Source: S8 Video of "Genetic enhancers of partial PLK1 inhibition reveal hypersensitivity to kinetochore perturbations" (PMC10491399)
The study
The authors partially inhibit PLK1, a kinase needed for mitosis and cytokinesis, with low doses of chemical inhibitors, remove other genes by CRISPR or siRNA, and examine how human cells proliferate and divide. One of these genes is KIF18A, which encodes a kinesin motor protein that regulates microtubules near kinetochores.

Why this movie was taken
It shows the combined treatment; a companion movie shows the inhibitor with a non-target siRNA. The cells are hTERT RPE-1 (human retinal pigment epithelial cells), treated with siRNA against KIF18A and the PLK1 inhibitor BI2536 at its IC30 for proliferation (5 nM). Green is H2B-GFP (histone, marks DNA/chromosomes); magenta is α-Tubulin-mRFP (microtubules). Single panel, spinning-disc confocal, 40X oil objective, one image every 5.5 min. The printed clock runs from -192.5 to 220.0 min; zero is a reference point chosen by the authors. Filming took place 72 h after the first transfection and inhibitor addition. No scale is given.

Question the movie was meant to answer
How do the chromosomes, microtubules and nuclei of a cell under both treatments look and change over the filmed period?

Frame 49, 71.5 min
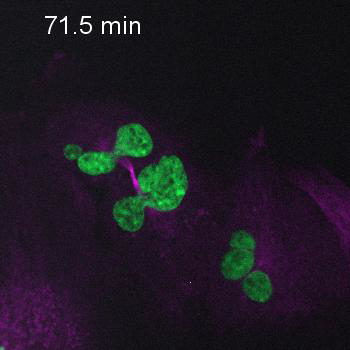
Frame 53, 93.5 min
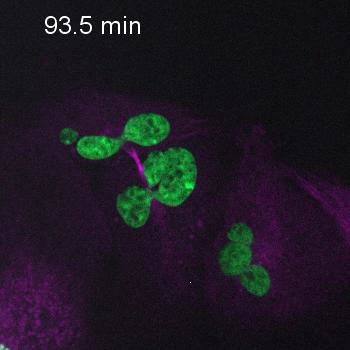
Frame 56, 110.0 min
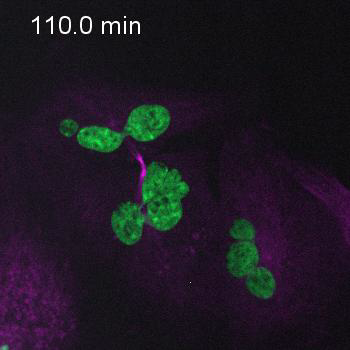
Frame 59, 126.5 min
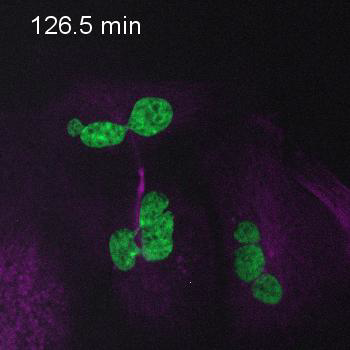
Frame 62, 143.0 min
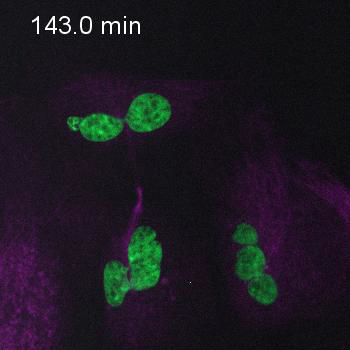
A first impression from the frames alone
A G1 nucleus crumples within one frame interval, then smooths while its outline shrinks as the cell starts to move away. Seen: the large, flat-sided nucleus becomes deeply scalloped by frame 56. At the same time the bridge kinks, its sister-side tubulin fades and a dark gap opens between the daughters. The folds then shallow while projected area falls (about 13% by frame 59 in the notes) and the nucleus moves steadily away from the sister. Inference: this may mark a switch from symmetric spreading to polarised migration, with sudden loss of flattening tension. Smoothing without re-flattening suggests that the nucleus grows taller, loses volume or retracts surplus envelope. Established: nuclei wrinkle when cytoskeletal tension drops. An untreated companion reportedly crumples too, so this may be general rather than a treatment effect.

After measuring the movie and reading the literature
Newborn nucleus wrinkles as its cell pulls back
In one filmed cell, about two hours after division, one daughter nucleus became scalloped within a single 5.5-minute interval, just after it began moving away from its sister, and then became smaller in outline and smoother; both nuclei in the untreated control movie also scalloped this fast, but did not then shrink or smooth, and the cause was not tested.

The cause of this event cannot be tested here: the movie gives 2D frames every 5.5 min without lamin or actin, and I did not track the cell edge. What follows is one event.

About 100 minutes after anaphase, the main nucleus of the lower daughter is large. Its right margin is convex in frame 53, straight in frames 54-55 and notched in frame 56. Sharpness of the sister and a neighbour is unchanged across that interval. The number of concavities rises from 3 to 5, but circularity also rises and the deepest concavity falls, because an older cleft dominates the outline. The scalloping thus rests mainly on what is seen at the margin.

Three details change. The nucleus already had a groove and cleft, and one notch lies on that groove. The outline falls by 22% by frame 59 and 40% by frame 67, more than stated, while the sister's grows. Smoothing is temporary: a cleft opens in frame 70 and a lobe separates in frame 71.

Nuclear displacement rises from 3.9 px in frame 54 to 12 px in frame 55, and the tubulin-poor gap begins to open. The scallops follow in frame 56, although much of the gap opens later and flattening of the margin overlaps the first motion.

Fast scalloping occurs in 3 of 12 daughter nuclei in six movies: this one and both daughters in si-Ctrl + DMSO. Treatment is therefore not required for it. Other movies, judged by eye, show corrugated lobes (KIF18A siRNA), mild notching (SKA1 siRNA) or neither (inhibitor alone, two movies). The whole sequence occurs in 1 of 12. In the control, one scalloped nucleus kept enlarging and the other stayed irregular, which speaks against one general sequence.

The best reading, at about 55%, is ordinary mechanics: a nucleus with spare envelope folds as the cell margin draws back and it rounds up. Mean H2B rising 16% fits a thicker nucleus but does not conserve the sum; height and volume are unknown. Unmasking of lobes left by incomplete coalescence is the main rival. Polarised migration cannot be separated from simple retraction.

Fig 6A shows this cell only to 93.5 min, just before the event, and Fig 6C-D pools shape measures without time; the passages read do not describe it. The nearest paper opened, PMC13650492, already reports reversible wrinkling with rounding, including RPE1 under trypsin; excess-lamina models explain folds. Only the post-mitotic setting is left as new, with one example.

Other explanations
1. Unmasking of pre-existing lobes left by incomplete nuclear coalescence: about 25% as the main cause, about 45% as a contributor. For: groove and cleft before frame 56; a lobe separates in frames 70-71. Against: the right margin was convex in frame 53.
2. Tilt, height change or projection: about 10% as the main cause. For: 2D compressed frames; summed H2B falls 30%; whether frames are projections is not stated. Against: sister and neighbour sharpness unchanged across 55-56; lobes can be followed over frames 56-62. It is likely to be part of the area fall.
3. Push by the bridge microtubule bundle: about 5%. The bundle lies beside the nucleus but new notches are on the opposite side.
4. Treatment required for the fast scalloping: about 3%. Both si-Ctrl + DMSO daughters scallop. Whether treatment changes frequency, depth or the later shrinking cannot be told from one cell per condition.
5. Loss of nuclear volume: about 2% as the main cause; not testable here.

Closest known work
NEAREST: PMC13650492 (opened by passage). Wrinkles form with cell and nuclear rounding, trypsin or F-actin disruption in MCF10A and RPE1; live imaging in MCF10A shows them transient and reversible at low density; rare in unperturbed RPE1. Same: fast reversible folding with geometric change. Differs: interphase, lamin B1 label.
PMC8730821 (opened by passage): rounded nuclei store excess envelope in folds that go on spreading; a retracting cell boundary rounds nuclei in trypsinised cells. Same proposed mechanism, different setting.
PMC10308086 (opened by passage): model with fixed volume and excess lamina area predicts folds below a spreading threshold.
PMC12376529, PMC6726894: search openings only, not opened.
LEFT AS NEW: only the setting, an early post-mitotic RPE-1 daughter folding as it separates from its sister, 1 event.

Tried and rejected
Solidity, circularity and deepest concavity as crumple markers: they do not mark frame 56 (circularity rises, deepest concavity falls), because the older basal cleft dominates. The metric does mark the visible S1 events: right 1.3, 1.2 to 5.2, 3.1, 1.5 px with solidity 0.973 to 0.946; left 6.5, 1.8 to 4.8, 3.5, 3.1, 2.8, 2.2 px with solidity 0.921 to 0.892. Bleaching rejected by the sister's sum. Stage drift rejected: neighbour and sister do not share the motion. Fine red structure next to nuclei not used (codec ghosting). 'Crumpling precedes migration' is not supported: motion rises in frame 55. Not run: edge tracking in S1, the outline metric in S2, S3, S5 and S7, and any test of volume, height or tension.

